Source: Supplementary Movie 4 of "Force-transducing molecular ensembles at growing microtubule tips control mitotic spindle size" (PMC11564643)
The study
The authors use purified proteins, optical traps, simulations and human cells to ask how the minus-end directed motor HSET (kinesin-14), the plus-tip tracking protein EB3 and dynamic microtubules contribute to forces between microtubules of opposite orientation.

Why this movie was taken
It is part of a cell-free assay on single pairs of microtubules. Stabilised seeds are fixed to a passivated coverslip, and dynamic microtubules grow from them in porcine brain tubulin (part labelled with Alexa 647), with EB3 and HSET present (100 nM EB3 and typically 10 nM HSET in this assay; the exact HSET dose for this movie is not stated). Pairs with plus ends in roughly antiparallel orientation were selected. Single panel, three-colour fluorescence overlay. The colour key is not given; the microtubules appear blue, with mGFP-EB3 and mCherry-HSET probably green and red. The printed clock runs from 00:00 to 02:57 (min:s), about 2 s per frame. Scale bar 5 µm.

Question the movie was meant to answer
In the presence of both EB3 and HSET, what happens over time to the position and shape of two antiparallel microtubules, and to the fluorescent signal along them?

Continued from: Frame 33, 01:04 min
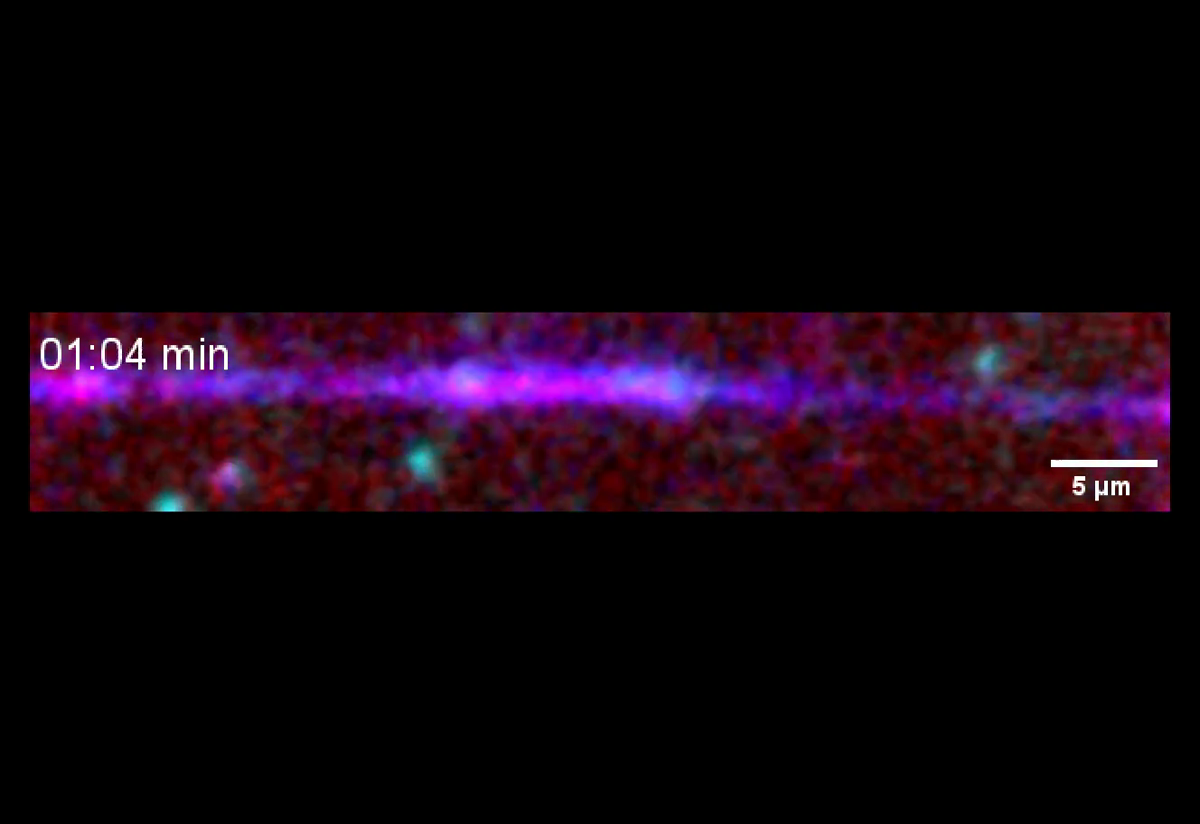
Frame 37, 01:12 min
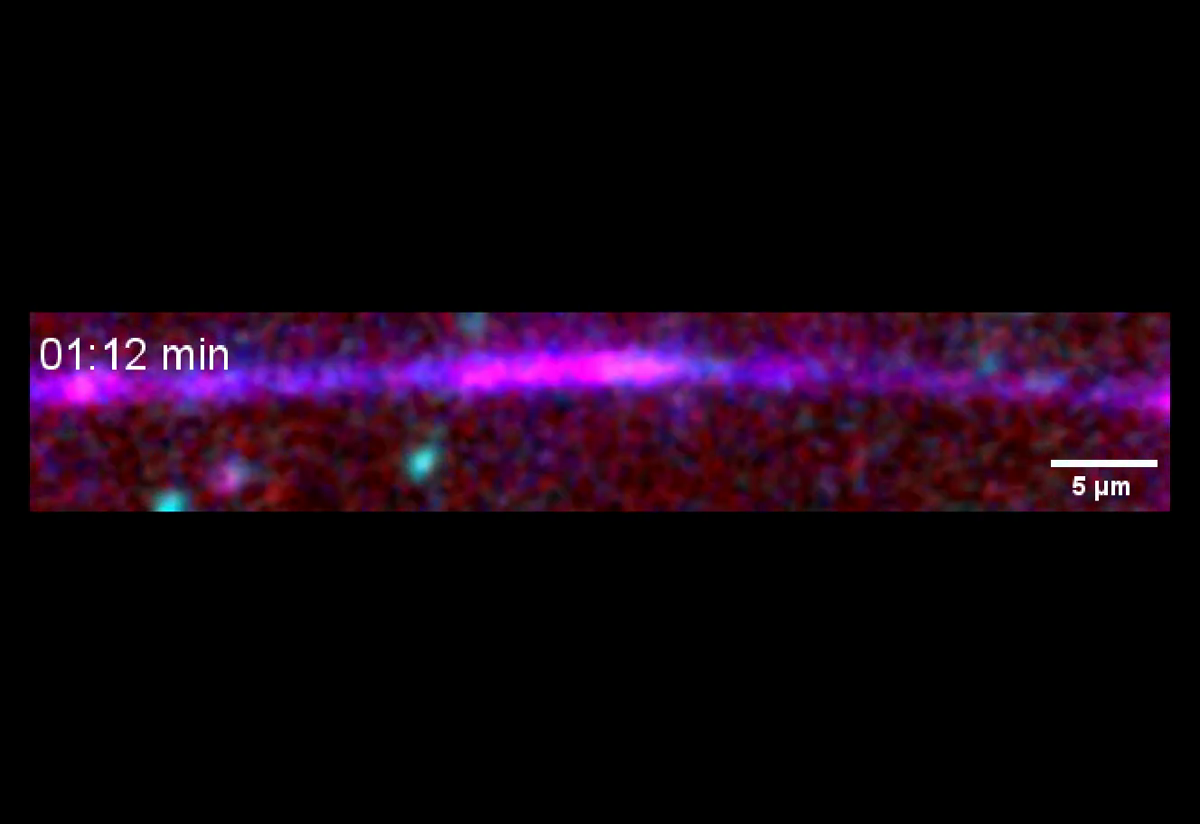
The captured pair stays locked as an antiparallel bundle while HSET becomes more prominent in its overlap. The joined lattices look narrower and, by 01:10–01:12, carry a strong, nearly continuous probable HSET signal that ends sharply where each microtubule becomes single. Motors gripping two lattices probably stay bound longer, concentrating there and drawing the filaments closer; reduced bending may also sharpen the signal.

The overlap stops lengthening, staying near 11 µm although growth at the earlier rate should have added over 1 µm. Probable EB3 still flares at one overlap end at 01:08, but neither end has a clear comet by 01:12, and the other end retreats perhaps 0.6 µm. Slowed growth or early shrinkage is possible, though height changes and one noisy frame leave this unproven.

The bundle's middle bows sideways by about 0.8 µm by 01:12 while its ends and coverslip spots stay put. HSET therefore holds the pair together without yet pulling it straight; thermal bending or flow can still deflect it.

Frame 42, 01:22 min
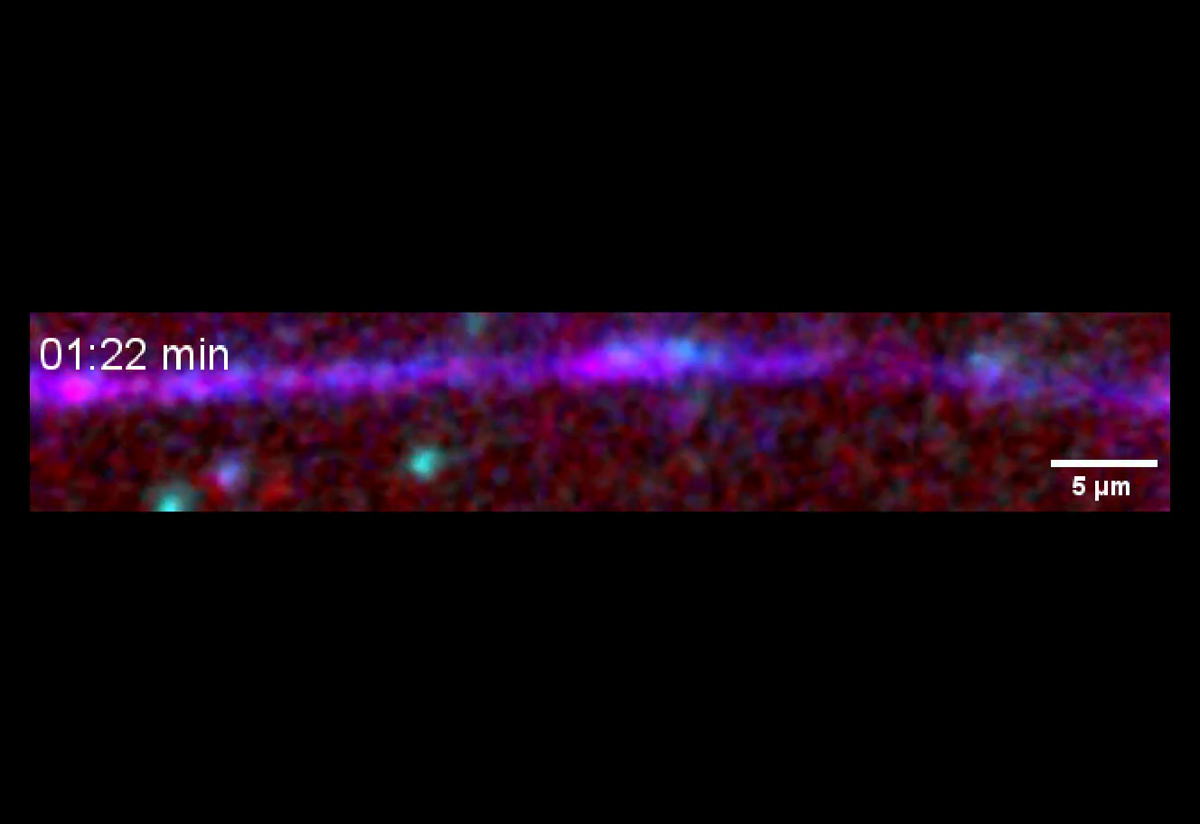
One microtubule now shrinks rapidly within the bundle, so early shrinkage, left open in the last note, looks likely. The HSET-rich overlap shortens from about 10 to about 5 µm, almost entirely from one end. That boundary recedes at roughly 0.7–0.8 µm/s until 01:18, slows by 01:20 and barely moves by 01:22. Both seeds stay put and single lattice remains behind the boundary, as expected if one plus end underwent catastrophe and depolymerised along its intact partner. HSET walking or sliding would probably be too slow.

At the opposite overlap end, the other plus end shows a probable EB3 signal at 01:14 and more diffusely afterwards, without clear advance, suggesting slow growth or a stall.

The seed-to-seed line also bows further outward, from about 1.1 to 1.5 µm, although the overlap is shrinking. The remaining HSET bridges therefore do not pull the pair taut, and the bow need not come from overlap growth; bending by residual push, flow or thermal motion are all possible.

HSET does not prevent depolymerisation, but the remaining overlap stays crosslinked. Its probable signal follows the shrinking edge without brightening and is weaker at 01:22, so many motors probably detach with lost lattice. The late slowing could reflect HSET crosslinks resisting shrinkage or the start of rescue.

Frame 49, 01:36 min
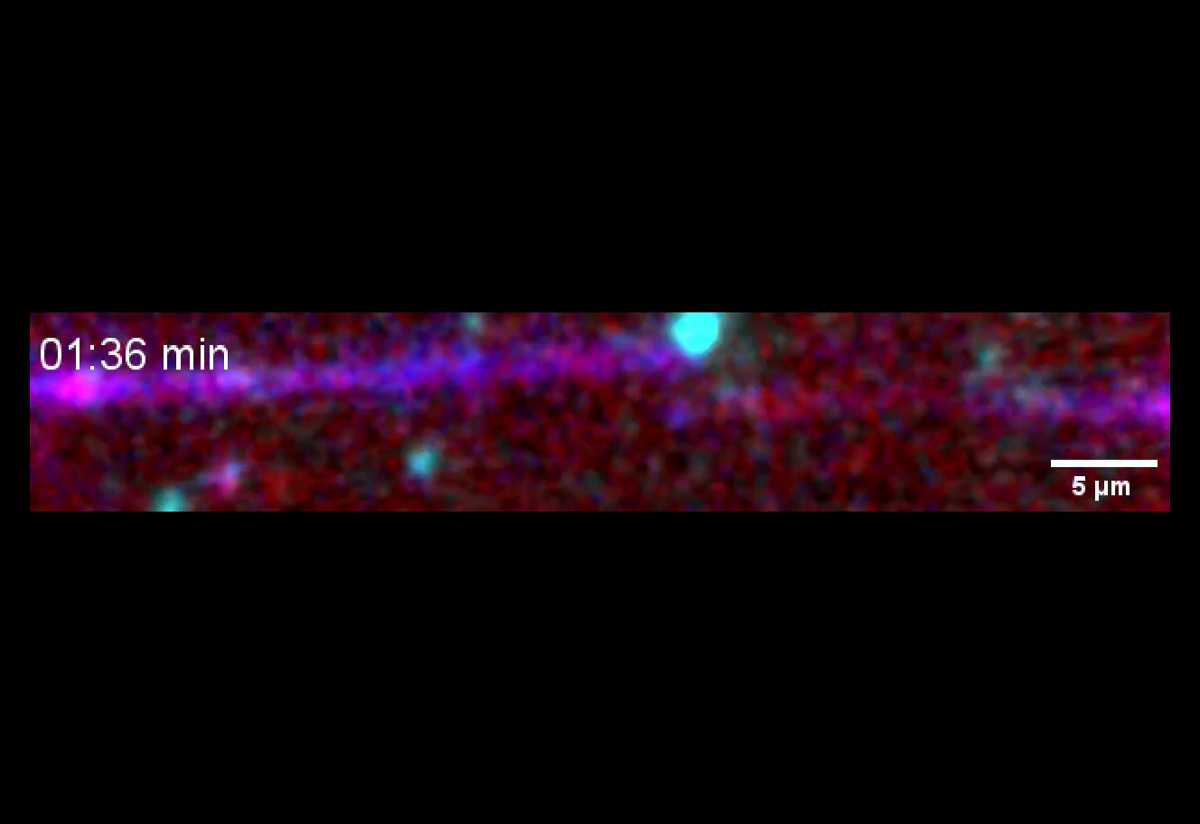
The overlap collapses and the bundle comes apart. One microtubule keeps shrinking: after its edge almost stands still from 01:20 to 01:24, the last 5 µm or so of overlap is essentially gone by 01:28. The slowing in the last note was therefore at most a pause, not lasting rescue. Probable HSET is dense in the short remnant at 01:24, lingers on the newly single lattice at 01:26, then fades as the second lattice disappears. HSET's crosslinks therefore outlast neither the depolymerisation nor the overlap. The outward bow, still about 1.6–1.8 µm at 01:26, drops to about 1 µm as the last overlap goes, as if some load were released, though thermal bending could do this too.

By 01:28–01:32 the two filaments meet roughly end to end. By 01:34–01:36 they are offset sideways by about 2 µm, so little tethering remains.

At the surviving plus end, probable EB3 builds up from 01:26 until the spot saturates at 01:32–01:36. It matches the bright comet this same tip carried at 00:12–00:24 and shows almost no HSET signal, so a growing, EB3-rich cap that is no longer buried in the bundle explains it without a special aggregate. It moves with the tip as the filaments separate, which suggests attachment.

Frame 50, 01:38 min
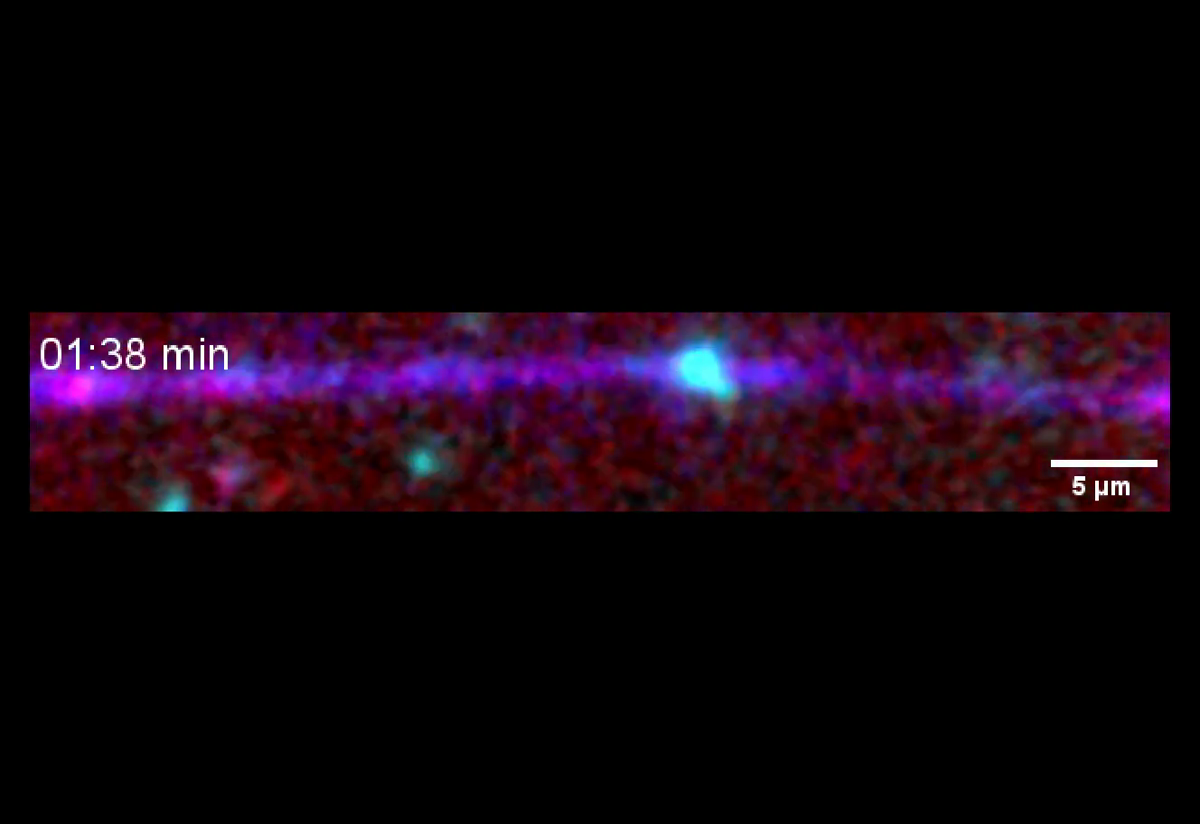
The two separated microtubules come back together within 2 s. The surviving plus end, with its bright EB3 comet, swings about 1.5 µm toward its partner while the shortened microtubule's end swings a similar distance the other way, so the pair forms one nearly continuous line from seed to seed. The seeds stay put, which rules out stage drift.

A re-formed HSET bridge could draw the ends together, and a hidden tether may have survived the separation, but no HSET build-up marks the junction yet. A single step this fast is equally compatible with thermal bending.

For about 3 µm beyond the comet, the partner's tubulin signal is strong again after being almost invisible at 01:36. It was also visible at 01:34, so the shortened filament has probably dropped back into the illuminated layer; rapid regrowth over that distance is unlikely. The EB3 spot at the junction carries a small tail on the partner's side. The tail could be movement during exposure or a second, smaller EB3 signal at the partner's own tip, which would mean that this microtubule has stopped shrinking and begun to regrow.

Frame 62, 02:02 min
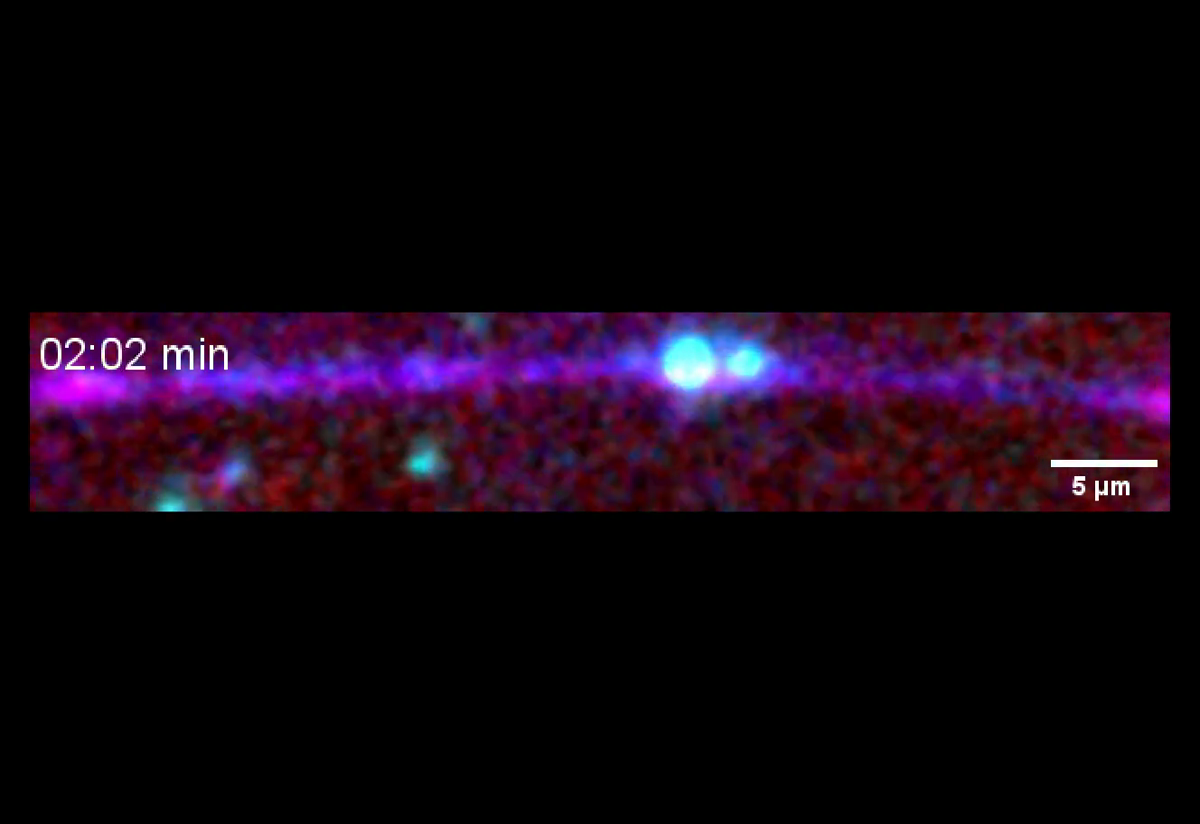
Both plus ends are growing again, meet, and start to pass each other. At 01:40 the ends stand about 2 µm apart sideways and each carries its own bright EB3 body, one on the left-anchored and one on the right-anchored microtubule. The shrunken microtubule has therefore been rescued and has regained a growing, EB3-rich tip. From 01:42 the ends stay joined in one continuous, gently arched line between fixed seeds, with a bow of about 1.1 µm, which suggests a tether without enough net tension to pull it straight.

The two EB3 bodies overlap at the junction, elongate along the line from about 01:50 and by 02:02 stand about 2.7 µm apart, separating in opposite directions at roughly 10 µm/min combined, about twice the growth rate of one tip. Two plus ends growing past each other, each keeping its own comet, explains this and rebuilds a short antiparallel overlap. An exchange of EB3 while the comets were superimposed cannot be excluded.

Probable HSET signal appears at the junction as soon as the ends join at 01:42 and strengthens to 02:02, when it also lies between the spots. Equally bright isolated EB3 comets earlier showed almost none, so HSET builds up where the two lattices meet rather than wherever EB3 is dense.

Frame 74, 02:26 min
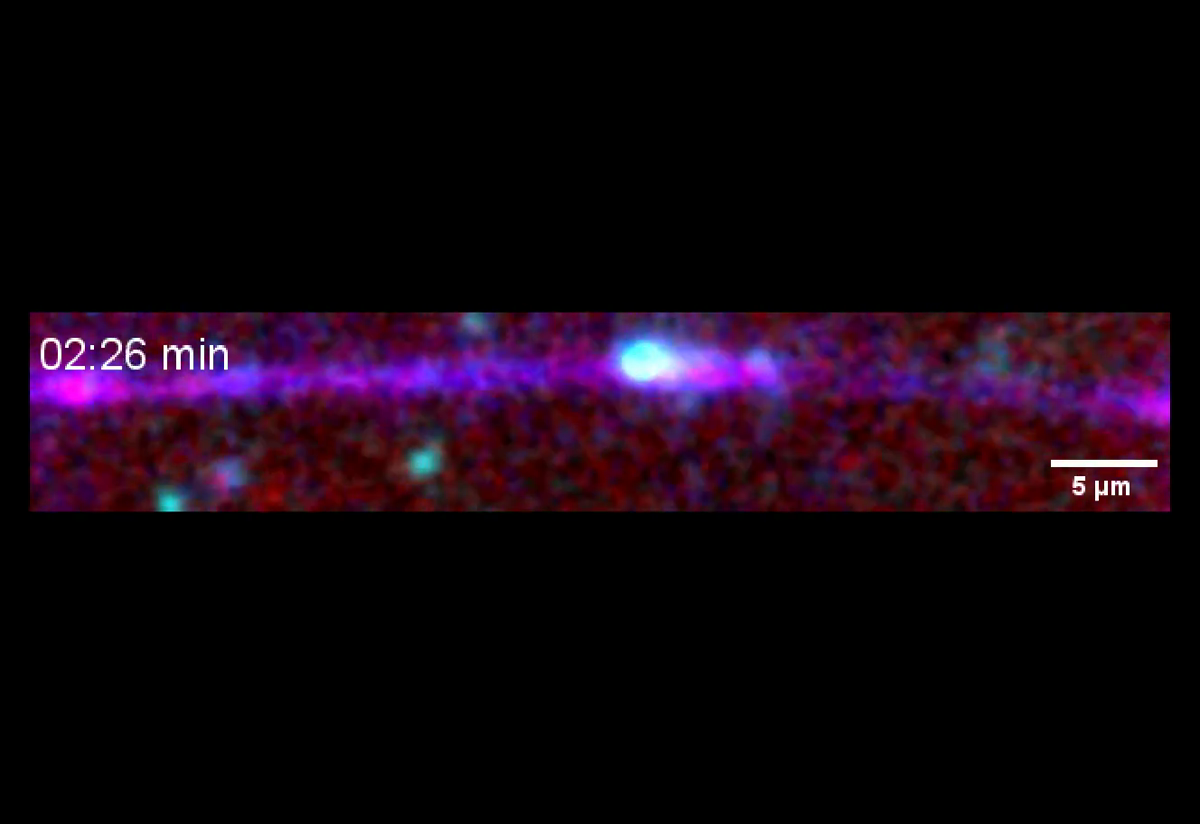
The two microtubules rebuild an antiparallel overlap, and HSET fills it. The EB3-marked tips move apart from about 2.7 to 5.7 µm, with a tubulin-rich stretch between them and single lattice beyond each, as expected for two plus ends growing past each other.

The larger EB3 spot, on the right-anchored microtubule, advances steadily at about 4–5 µm/min, matching earlier tip growth. HSET can also carry material toward a partner's minus end, but faster: about 9 µm/min for HSET–tubulin particles (PMC6037785), and roughly 15 µm/min for EB3 particles in another movie of this study. Growth of the tip is therefore the better reading. The smaller spot moves only about 1 µm, nearly stopping after 02:18, and is dim by 02:22–02:26, so its microtubule's growth is probably slowing, though catastrophe is not visible.

Probable HSET persists between the spots throughout and spreads as they separate, at a strength similar to the first bundle, consistent with motors binding both lattices. It also rises at the larger spot itself. The seed-to-seed line remains gently arched, with a steady bow of about 1.2 µm, so any HSET force has not pulled it taut.

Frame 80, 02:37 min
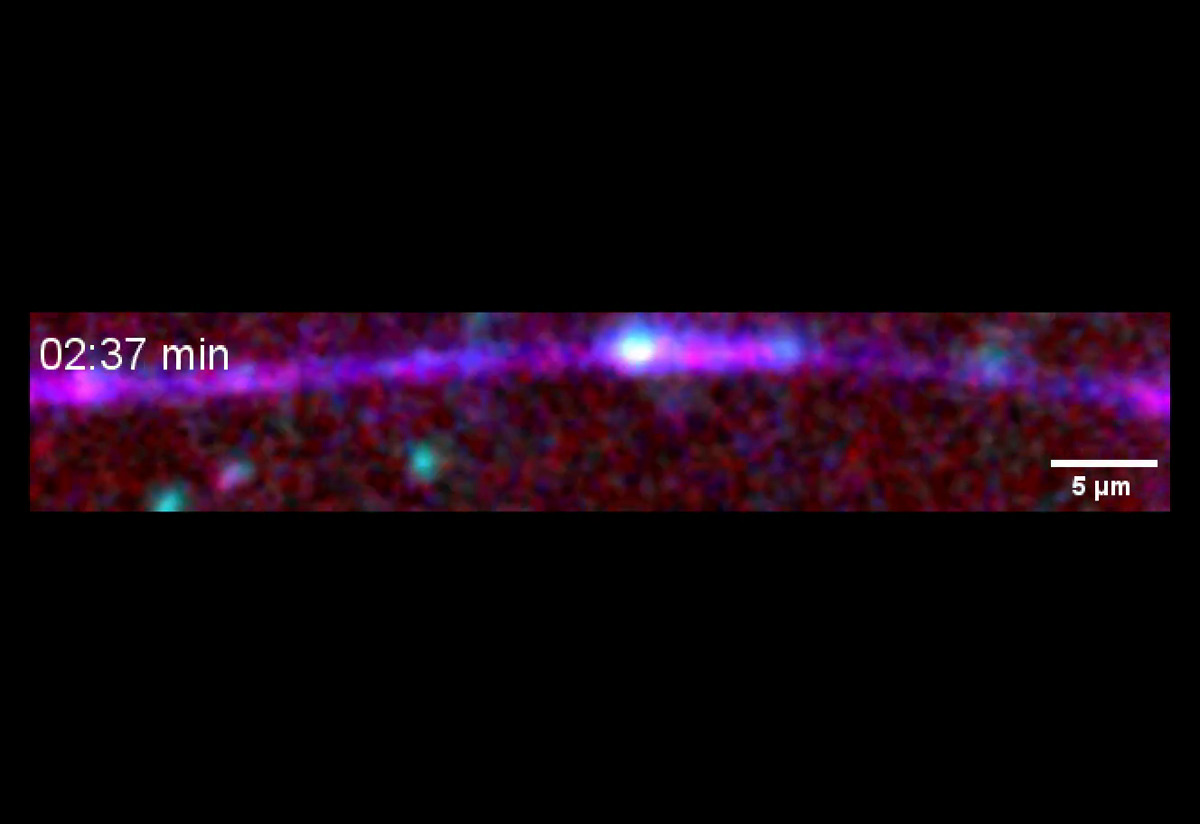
Both plus ends extend the rebuilt overlap from about 5.7 to nearly 7 µm, and HSET occupies the new stretch. The weaker tip moves again, advancing about 0.7 µm (3–4 µm/min), and a bright probable EB3 comet appears on it at 02:35. My earlier view that this end was slowing therefore described at most a pause. The tip with the larger EB3 spot advances a little less, about 0.5 µm, so its growth has slowed. Probable HSET signal stays nearly continuous between the tips, suggesting that motors populate the lengthening double lattice.

The overlap also bows further outward, from about 1.2 to 1.8 µm, mostly after 02:28, while both seeds stay put. Net HSET contraction should straighten the line, so inward pull is not dominating here. If EB3–HSET complexes coupled each growing tip to its partner's lattice, growth could push the filaments apart and make them buckle between the fixed seeds. Thermal bending or flow could produce a bow this small, however.

